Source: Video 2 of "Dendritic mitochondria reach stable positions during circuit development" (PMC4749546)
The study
The authors image mitochondria in dendrites of retinal ganglion cells in intact, flat-mounted mouse retinas, and ask how development and neuronal activity relate to where mitochondria sit and how they move.

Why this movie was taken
At postnatal day 9 (P9) the retina generates spontaneous waves of activity. Ganglion cells in a retinal explant were labelled by gene gun with a calcium sensor and a mitochondrial marker, and both were filmed together by two-photon microscopy; no drug is mentioned for this movie. Three stacked panels show the same stretch of dendrite. Top: GCaMP6 (grey, brighter when calcium rises). Middle: mitoDsRed (mtDsRed), marking mitochondria. Bottom: one dot at each tracked mitochondrion position, green in frames where the authors scored it as moving, red where stationary. Frames were taken at 0.9 Hz (about 1.1 s apart); the printed clock (read as min:s) runs from 00:00 to 05:26. Scale bar 5 µm.

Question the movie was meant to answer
Is there any relation between spontaneous calcium changes in the dendrite and the movement of its mitochondria?

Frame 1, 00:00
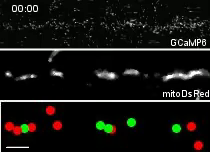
This stretch of ganglion cell dendrite carries mitochondria that supply ATP and buffer calcium along the shaft. In neurons generally, kinesin and dynein haul them along microtubules through Miro/TRAK adaptors, and dendritic microtubules of mixed polarity allow travel both ways. At P9, retinal waves are usually still driven by acetylcholine, with glutamate taking over around P10 (PMC4861735), although glutamate blockers can already silence starburst cells at P9 (PMC7759856); in this study's companion recording, a nicotinic blocker abolishes them. Each wave should depolarize the dendrite and admit calcium, largely through voltage-gated channels. In cultured neurons, calcium binding to Miro can halt mitochondria, so waves might be expected to stop them where calcium rises; the movie tests whether that holds in intact retina.

The dendrite now appears to be at rest: GCaMP6 barely outlines the shaft above noise, with no local or spreading calcium rise. Mitochondria occupy much of it, from a spot under 2 µm to a continuous stretch of about 10 µm, which may be several organelles end to end. Gaps between them leave some segments without a resident mitochondrion. Another lies off the main shaft, probably in a side branch or crossing process. The authors score five of 13 tracked positions as moving, some within the same mtDsRed cluster as stationary ones. Quiet calcium thus coexists with both states, though one frame cannot itself show motion.

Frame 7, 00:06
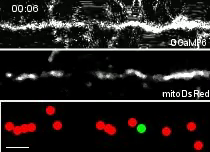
A calcium transient now sweeps the dendrite: GCaMP6 stays near baseline through 00:04, rises along most of the shaft at 00:05 and is intense along nearly all of it by 00:06. This near-synchronous rise suggests widespread depolarization, probably a retinal wave acting through nicotinic or glutamate receptors and voltage-gated channels, rather than input at one synapse. Fine processes beside the shaft also brighten, perhaps filopodia or neighbouring branches. At about one frame per second, a direction of spread cannot be resolved.

Mitochondrial pausing does not follow this calcium rise. The scored movers fall from five to one by 00:01 and none at 00:02, then three move again at 00:03, all while calcium is low. One mitochondrion near the middle extends an end by roughly 1.5 µm into the adjacent gap before the transient. A tracked position there stays scored as moving at 00:05 and 00:06, shifting back in submicron steps. So there is no abrupt, general calcium-triggered arrest here, although a delayed Miro-dependent effect remains possible.

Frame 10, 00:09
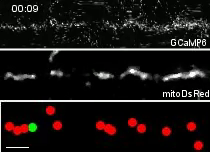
The dendrite is clearing its calcium load. GCaMP6 falls steadily from its 00:06 peak, stays clearly raised at 00:07 and nears baseline by 00:09, fading along the whole shaft and in the fine side processes. Plasma-membrane pumps, sodium-calcium exchange and ER uptake probably drive this, perhaps with mitochondrial uptake, which mtDsRed cannot report. Because GCaMP6 unbinds calcium slowly, free calcium probably fell sooner than the signal suggests.

The last mover stops at 00:07, and every tracked mitochondrion is scored stationary through 00:08. At 00:09 one position at the end of a cluster moves about 0.25 µm into the neighbouring gap. This order could fit a brief Miro-dependent arrest and release, but support is weak: motion also ceased at 00:02 with calcium low, only one mover was available to stop, and the restart is tiny. The mitochondria otherwise hold their places, so this transient has not visibly redistributed them.

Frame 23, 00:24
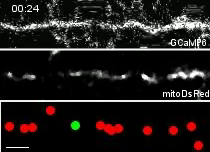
The mitochondria redistribute while dendritic calcium is low, and then a second calcium transient lights nearly the whole shaft by 00:24, about 18 s after the first peak. This is probably another wave-driven depolarization; in the study's companion recording, transients in another P9 ganglion cell can also follow each other by only 12–17 s.

GCaMP6 stays near baseline from 00:12 to 00:22. By 00:17 an arched mitochondrial stretch has parted, one piece moving roughly 3 µm to meet the neighbouring cluster. The parting could be fission or two abutting organelles separating, and contact does not prove fusion. From 00:19, one mitochondrion runs out of the field, while a small one crosses a gap the opposite way, covering about 4 µm by 00:24. Such fast, bidirectional runs probably reflect kinesin and dynein on mixed-polarity microtubules.

The small mitochondrion is still scored as moving at 00:24 in high calcium, arguing against obligatory immediate arrest. Another mover has stopped by then, so one-to-one coupling remains unresolved.

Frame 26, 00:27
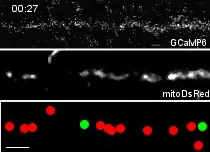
The dendrite clears its second calcium load over about 3 s, much as it did the first, while individual mitochondria stop and start independently. GCaMP6 is still clearly raised at 00:25, dimmer at 00:26 and near baseline by 00:27.

The small mitochondrion stalls at 00:25, then resumes in the same direction at 00:26 before calcium has fully cleared. It covers about 2 µm by 00:27 and closes on the neighbouring cluster. Yet at 00:25 a position at that cluster's far end is scored as moving, shifting about 0.4 µm before stopping. One mitochondrion pausing as another moves, within one shared transient, argues against a uniform calcium brake. The stall could be a brief Miro effect, but ordinary saltatory transport, with motors detaching and re-engaging, explains it equally well.

A newly tracked mover appears at 00:27 where mtDsRed now reaches the field's edge, probably a mitochondrion arriving from beyond it or one end extending.

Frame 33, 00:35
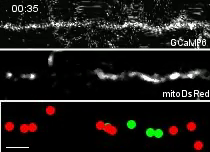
Mitochondria are hauled along the dendrite while calcium is low, then a third transient begins. GCaMP6 stays near baseline through 00:33, rises slightly at 00:34 and is raised along the whole shaft at 00:35, about 11 s after the previous one, probably a third wave in a closely spaced group.

The mover at the field's edge now looks like a separate travelling mitochondrion rather than an extending end. The authors' track carries it about 9 µm past stationary mitochondria, with nearly 5 µm covered between 00:31 and 00:33, probably by motors on a separate microtubule track. It slows beside the next mitochondrion before calcium clearly rises, so calcium is unlikely to have slowed it. Going the opposite way, part of the middle cluster leaves after 00:31 and advances about 2 µm. By 00:35 these mitochondria nearly abut; fusion is unproven.

At 00:35 both travellers are still scored as moving, and their neighbour, paused at 00:33–00:34, shifts slightly again, further weakening an immediate Miro-type arrest.

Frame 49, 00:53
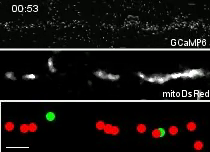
The dendrite clears its third calcium load by about 00:38, and no further transient follows through 00:53. Its mitochondria settle and then restart in this quiet period. Only one is scored as moving at 00:38, and none from 00:41 to 00:44. That lull could fit a delayed Miro effect, but a similar one came at 00:02 without a transient, so coincidence remains plausible.

By 00:47 one mitochondrion has advanced about 1.5 µm toward the middle cluster, briefly opening a gap behind it. Its leading neighbour then goes the other way: by the authors' track it runs back about 6 µm between 00:49 and 00:54, passing the one that had just advanced, which stays still. mtDsRed retreats about 2 µm at that end, widening the gap beside the middle cluster and leaving an almost continuous chain. Two neighbours moving in opposite directions suggest separate organelles with different motors engaged, although overlap leaves the identities uncertain.

The mitochondrion off the shaft, previously stationary, also extends or slides about 1.5 µm toward the shaft. No calcium rise triggers these restarts.

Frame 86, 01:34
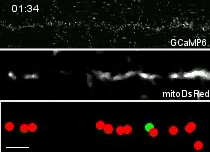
Mitochondria keep redistributing with no calcium rise: GCaMP6 stays near baseline throughout, nearly a minute after the third transient. The formerly off-shaft mitochondrion enters the shaft by 00:59, favouring a true side branch over an unrelated crossing process. Its mtDsRed signal dims by 01:06 and merges with its neighbours, but the authors' track carries it about 21 µm by 01:34, past the stationary middle cluster. It peaks near 1 µm/s between 01:06 and 01:13, then slows, probably reflecting sustained motor-driven transport through a crowded shaft.

Going the opposite way, another mitochondrion crosses about 4 µm by 00:59 and docks at the middle cluster. A third track leaves the chain in the other direction, opening a gap there. By 01:34 the traveller helps bridge the earlier gap; contact does not prove fusion.

Only one to three positions are scored as moving at a time, and the two farthest clusters behind the traveller's entry point hold still. Low calcium thus permits transport without mobilizing everything, suggesting local anchoring or motor engagement also matters.

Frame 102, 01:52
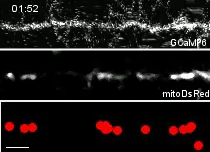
The dendrite fires a fourth transient, rising slightly at 01:36, raised along the whole shaft at 01:37 and largely cleared by 01:39, then a fifth at 01:52. This spacing of about 14 s again suggests a group of retinal waves.

The traveller's stop is not a response to the fourth transient: it is already stationary, with every other visible position, at 01:35 in low calcium. One middle position slides back slightly as calcium begins to rise at 01:36, and no other movement is evident until 01:41. The traveller restarts by 01:43 and covers about 4.5 µm by 01:46, reaching the next cluster. Two middle positions also shift back by less than 1 µm, helping open a gap where mtDsRed had been nearly continuous.

The fifth transient gives the best match so far to Miro-type arrest. The traveller has gone nearly 3 µm further into the cluster, and the neighbour it left has slid about 1.7 µm the opposite way. Both are scored as moving at 01:51 and stationary at 01:52, as calcium peaks. With only two movers, ordinary pauses coinciding remain plausible.

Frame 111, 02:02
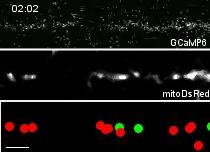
The dendrite clears its fifth calcium load by about 01:55, but its mitochondria do not wait. At 01:53, with GCaMP6 still at about 60% of its peak, the traveller, one middle-cluster mitochondrion and the one isolated between clusters are all scored as moving. The pause at 01:52 therefore lasted barely a second. If Miro contributed, its hold was released while calcium was still high; high calcium does not reliably keep these mitochondria still.

The traveller covers about 4 µm by 01:57, pauses in low calcium, then advances nearly 2 µm more to leave this stretch by 02:02, showing that the shaft serves as a through-route. At 01:59–02:00 GCaMP6 rises weakly along the whole shaft, probably a smaller transient, yet the traveller is still moving and the isolated mitochondrion restarts.

The middle mitochondrion advances about 2.5 µm the traveller's way while the isolated one moves about 1.5 µm toward it, narrowing their gap. A fainter stretch stays behind; fission or separation of abutting organelles could explain this. Several others remain still, so motility still looks individually regulated.

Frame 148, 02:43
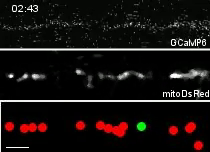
The dendrite stays electrically quiet, with GCaMP6 near baseline apart from a marginal brightening at 02:10, yet its mitochondria first halt and then travel far. All are scored stationary from 02:07 to 02:16, so a full lull again needs no large calcium rise. The isolated mitochondrion first reverses by 1–2 µm away from the middle cluster, then by 02:20 has probably crossed back over 5 µm to join it.

Another mitochondrion enters from one end around 02:20, pauses within the stationary cluster there, runs on in spurts, and has covered about 14 µm when it reaches the middle cluster at 02:43, still moving. One from the opposite end passes three stationary mitochondria at about 1 µm/s, then stops beside them. These opposed runs fit motors on mixed-polarity microtubules; the docking suggests local anchoring or crowding. A further mitochondrion is first tracked at 02:38 beside the faint side process and moves about 2 µm into the formerly empty gap, where it parks. It probably came out of that process, although departure from the cluster's edge is also possible.

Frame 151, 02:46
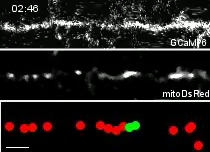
A sixth large calcium transient fills the dendrite, probably from another retinal wave, and mitochondrial movement continues as it rises. GCaMP6 is near baseline at 02:44, raised along the whole shaft at 02:45 and intense by 02:46, including fine side processes. This is about 54 s after the fifth large transient.

Scored movers go from one at 02:44 to three at 02:45 and two at 02:46, the reverse of what an immediate Miro-type arrest predicts. The incoming traveller keeps its direction, advancing about 1.3 µm since 02:43. A previously stationary middle-cluster mitochondrion sets off toward it, covering about 2 µm by 02:46, and mtDsRed gathers into a bright stretch where they converge; fusion is unproven. A third, at the edge of the farther cluster, shifts about 1 µm into the neighbouring gap, then stops at peak calcium.

Two starts coinciding with one rise could be chance, so this does not show that calcium mobilizes mitochondria. Most others stay still, again pointing to individual motor engagement or anchoring.

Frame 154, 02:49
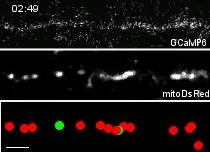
The dendrite clears its sixth calcium load by about 02:49, and neighbouring mitochondria respond differently to it. GCaMP6 is still strong at 02:47, falls through 02:48 and nears baseline along the whole shaft by 02:49. The mitochondrion at the edge of the farther cluster holds still from the peak through 02:47. It then leaves by 02:48 with calcium only partly cleared, covering about 2.5 µm across the gap by 02:49. A brief Miro-type hold and release could explain this.

The incoming traveller shows no such hold. It stays scored as moving throughout and accelerates as calcium falls, probably passing the outbound middle mitochondrion and penetrating about 3.4 µm into the cluster. Its counterpart stops by 02:48, during the decline rather than at the peak. Passing would mean the earlier contact did not fuse them, although overlapping tracks leave a reversal possible. Either way, shared calcium alone does not dictate when each mitochondrion's motors engage.

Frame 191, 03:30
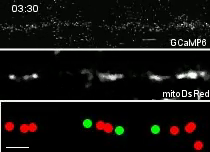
Mitochondria reshuffle through two more calcium transients. GCaMP6 is at baseline at 02:59 and intense along the whole shaft at 03:00, a seventh large transient only 14 s after the sixth, largely cleared by 03:04. A weaker one, about a third as large, peaks at 03:16. Both probably reflect retinal waves.

One mitochondrion starts toward the middle cluster by 02:55. If the tracks are linked correctly, it runs through that cluster while calcium is high, slowing from about 1.5 to 0.7 µm/s between 03:00 and 03:02 but never stopping. It then reaches about 2 µm/s, passes the stationary farther cluster and nears the field's edge by 03:17, moving through the weaker transient too. Crowding could explain the slowing as well as Miro.

The mitochondrion that had crossed the gap by 02:49 parks before the large transient and stays through both. It sets off at 03:17 and covers about 6.5 µm by 03:24 to reach the middle cluster.

The cluster's opposite end extends, pulls back slightly, then probably detaches after 03:24, carrying mtDsRed about 4 µm to refill a previously empty segment. One mitochondrion running while another stays parked in the same calcium again suggests individually controlled motors and anchors.

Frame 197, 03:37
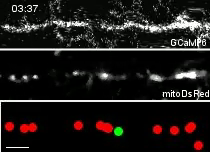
The dendrite fires an eighth large calcium transient, about 37 s after the seventh and probably from another retinal wave. Its mitochondria have mostly settled beforehand. GCaMP6 stays near baseline through 03:35, is raised along the whole shaft at 03:36 and is intense by 03:37.

The mitochondrion that left the middle cluster runs about 2 µm farther by 03:32. It then hardly advances and is scored stationary at 03:35, so its stop precedes visible calcium entry. It leaves behind a faint piece of mtDsRed, perhaps in a side process, through fission or separation of abutting organelles. At the farther cluster, a mover shifts about 0.5 µm and stops by 03:33, also in low calcium.

The one remaining mover does the opposite of Miro-type arrest. The middle cluster's other end pulls back about 1.3 µm by 03:34, then re-extends about 1 µm by 03:37 as calcium climbs, perhaps through opposing motors. Sampling only the peak would make the earlier stops look calcium-triggered.

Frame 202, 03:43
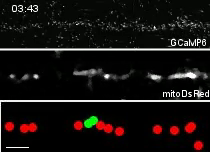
The dendrite clears its eighth calcium load by about 03:40, and two mitochondria leave the middle cluster as it does so. GCaMP6 is still clearly raised at 03:38, when the first is already scored as moving, and a second follows at 03:39 with calcium only partly cleared. Both head toward the mitochondrion that parked earlier across the gap. The leading track covers about 2.7 µm by 03:43; the other reaches it at 03:42, then apparently slips back by roughly half a micron. mtDsRed now bridges the gap, past the base of a faint side process. Contact does not prove fusion, and the departures could reflect fission or separation of overlapping organelles.

The mover at the cluster's opposite end stops by 03:39, during the decline. Starts and a stop within one falling transient again argue against a uniform calcium brake. A release from Miro-type hold could explain the starts, but these mitochondria were already stationary before calcium rose. The outer clusters stay put.

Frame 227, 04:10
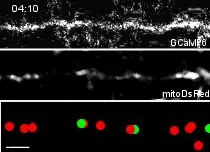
The dendrite fires a ninth large calcium transient, probably from another retinal wave and about 33 s after the eighth, following a period in which mitochondria moved a long way at low calcium. GCaMP6 stays near baseline through 04:09, then is intense along the whole shaft and side processes at 04:10.

In the quiet period, the two movers join the parked mitochondrion, and the stretch shifts about 4 µm into the gap by 03:51. It then splits: one mitochondrion runs about 6 µm to the outer cluster by 04:01 and reaches the field's edge by 04:06, while the rest slide back past the side process. Such separation argues against lasting fusion. Another travels over 10 µm through the opposite cluster.

That traveller is still scored as moving at 04:10. So is a position in the split stretch that restarted at 04:08–04:09, before calcium rose, and one elsewhere that first moves at 04:10 itself. High calcium again fails to impose a general Miro-type arrest: one mitochondrion keeps going through the rise and another starts during it, each shifting under 1 µm.

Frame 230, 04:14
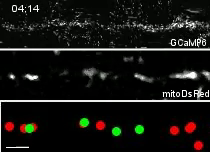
The dendrite clears its ninth calcium load by about 04:14, and mitochondria keep moving while it does. GCaMP6 is still strong at 04:11, falls through 04:13 and is near baseline by 04:14, with slight residual signal near one end.

At 04:11 a newly tracked mitochondrion is already moving in the outer cluster. It covers about 3.3 µm by 04:14 to meet its neighbours, leaving a gap behind. At the opposite end, the long-distance traveller leaves the field while calcium is still raised. Neither behaves as if Miro had imposed an arrest.

Between the clusters, one mitochondrion stops at 04:11 and restarts at 04:14, shifting about 1 µm, which could fit a brief hold and release. Yet its partner leaves the other way by 04:13, before calcium clears. Their separation could be fission or abutting organelles parting; the partner's roughly 3.3 µm tracked jump may overstate its speed, since faint mtDsRed already reached into that segment.

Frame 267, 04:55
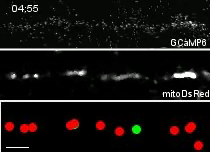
The dendrite stays quiet, with GCaMP6 near baseline throughout, while its mitochondria shuttle back and forth. By 04:20 one mitochondrion vacates its segment and runs about 7 µm to the brightest cluster, at roughly 1.2 µm/s. A mitochondrion rests there from about 04:24 to 04:40, is moving again at 04:41 and travels about 9 µm back by 04:55, refilling the empty gap with mtDsRed. Overlapping tracks cannot prove it is the same organelle.

A second stretch does likewise: it slides about 3 µm toward the opposite cluster by 04:27, meeting a mitochondrion that left that cluster at about 04:22, then moves back about 2.5 µm by 04:48. Such reversals probably reflect kinesin and dynein alternating, with temporary docking in between. They may spread ATP supply and calcium buffering without lasting redistribution.

Departure, docking and return all occur without a calcium rise, so a transient is unnecessary for either stopping or starting. Most tracked neighbours stay still.

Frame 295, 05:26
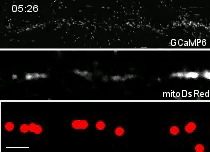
The dendrite ends the recording with a tenth large calcium transient, a long mitochondrial run that carries on through it, and then a lull in low calcium. GCaMP6 is raised along the whole shaft at 04:57, peaks at 04:58, about 48 s after the ninth, and nears baseline by 05:01; no other transient follows.

If the tracks are linked correctly, the mitochondrion moving at 04:55 slows from about 1.4 to 0.4 µm/s as calcium peaks, beside a parked mitochondrion, without being arrested. It speeds up at 05:00, briefly reaching about 3 µm/s, passes stationary neighbours and covers about 21 µm in all by 05:11, then stops in the end cluster, where mtDsRed now fills a former gap. Partial calcium-dependent braking could explain the slowing, but so could crowding. Its departure empties the segment it occupied at 04:55, so the earlier return was part of a through-run.

The cluster it passed shifts about 1 µm the opposite way; mtDsRed briefly extends off the shaft there at 05:20, perhaps into the side process. All tracked mitochondria are stationary by 05:26 in low calcium. Across ten large transients, stops and starts showed no consistent coupling to calcium, although occasional Miro-dependent pauses cannot be excluded.

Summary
This P9 ganglion cell dendrite supports two processes on different timescales. Ten large calcium transients, probably from retinal waves, fill nearly the whole sampled shaft (peaks at 00:06, 00:24, 00:35, 01:37, 01:52, 02:46, 03:00, 03:37, 04:10 and 04:58). They come at irregular intervals of 11 to 62 s and mostly near baseline within 3–4 s, presumably through pumps, exchangers and ER uptake. Weaker rises appear at 01:59 and 03:16. A nicotinic blocker abolishes the transients in the study's companion recording, so acetylcholine probably drives them.

Mitochondria meanwhile move one by one, probably carried by kinesin and dynein on mixed-polarity microtubules. Some travel right along the shaft: one from a side branch covers about 21 µm by 01:34 and leaves by 02:02, and another runs about 21 µm after 04:55, briefly reaching 3 µm/s. Others shuttle, dock, part or reverse, so gaps fill and reopen. Many tracked positions in the outer clusters barely shift. All are scored stationary at 05:26, yet mtDsRed is arranged differently from 00:00: local supply of ATP and calcium buffering has probably been reshuffled around a stable core.

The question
The movie answers for whole-dendrite calcium: it shows no consistent relation between these transients and mitochondrial movement. About 1.4 positions are visibly scored as moving per frame in high calcium and 1.5 in low, and a stop of even half the movers would have stood out from chance in this record. Mitochondria move during high calcium (00:06, 00:35, 01:53, 02:46, 03:00, 03:37, 04:10, 04:58), and all stop in low calcium (00:02, 02:07–02:16, 05:26). Long runs start without a transient (after 00:49, 02:20 and 04:41). This rules out an obligatory, general Miro-type arrest in this stretch. The one-frame pause at 01:52, the brief hold at 02:46–02:47, and the slowing of two travellers at 03:00–03:02 and 04:58–04:59 could be calcium-dependent, but ordinary saltatory pauses and crowding fit too. Developing cortical dendrites behave alike: global transients leave motility unchanged, whereas synaptic release can precede local arrest (PMC8423438). With one dendrite, few movers and no manipulation, a weak, delayed or synapse-specific effect remains possible.

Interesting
1. Parked mitochondria stay put while others pass them (00:59–01:34, 05:00–05:11). This suggests individual anchoring, perhaps by actin tethers such as those requiring VAP in hippocampal dendrites; syntaphilin is a poor candidate because it is axon-specific (PMC10766606). I am confident of the behaviour, not the mechanism. Test: deplete candidate tethers, or photoactivate single mitochondria to confirm passing.

2. Mitochondria meet and later part (03:43–04:01; 04:20–04:55). They may dock without fusing, or fuse transiently and divide. Confidence is moderate for contact and low for either mechanism, because tracks overlap. Test: photoactivate matrix GFP in one mitochondrion and watch for transfer, with and without mitofusin or Drp1.

3. Side branches may exchange mitochondria with the shaft. One enters by 00:59 (fairly confident), and another is first tracked beside a middle side process at 02:38, then parks in the gap (origin probable, not proven). This could help supply growing branches. Test: image whole arbors in 3D with a membrane label, and ask whether mitochondrial entry predicts branch survival.

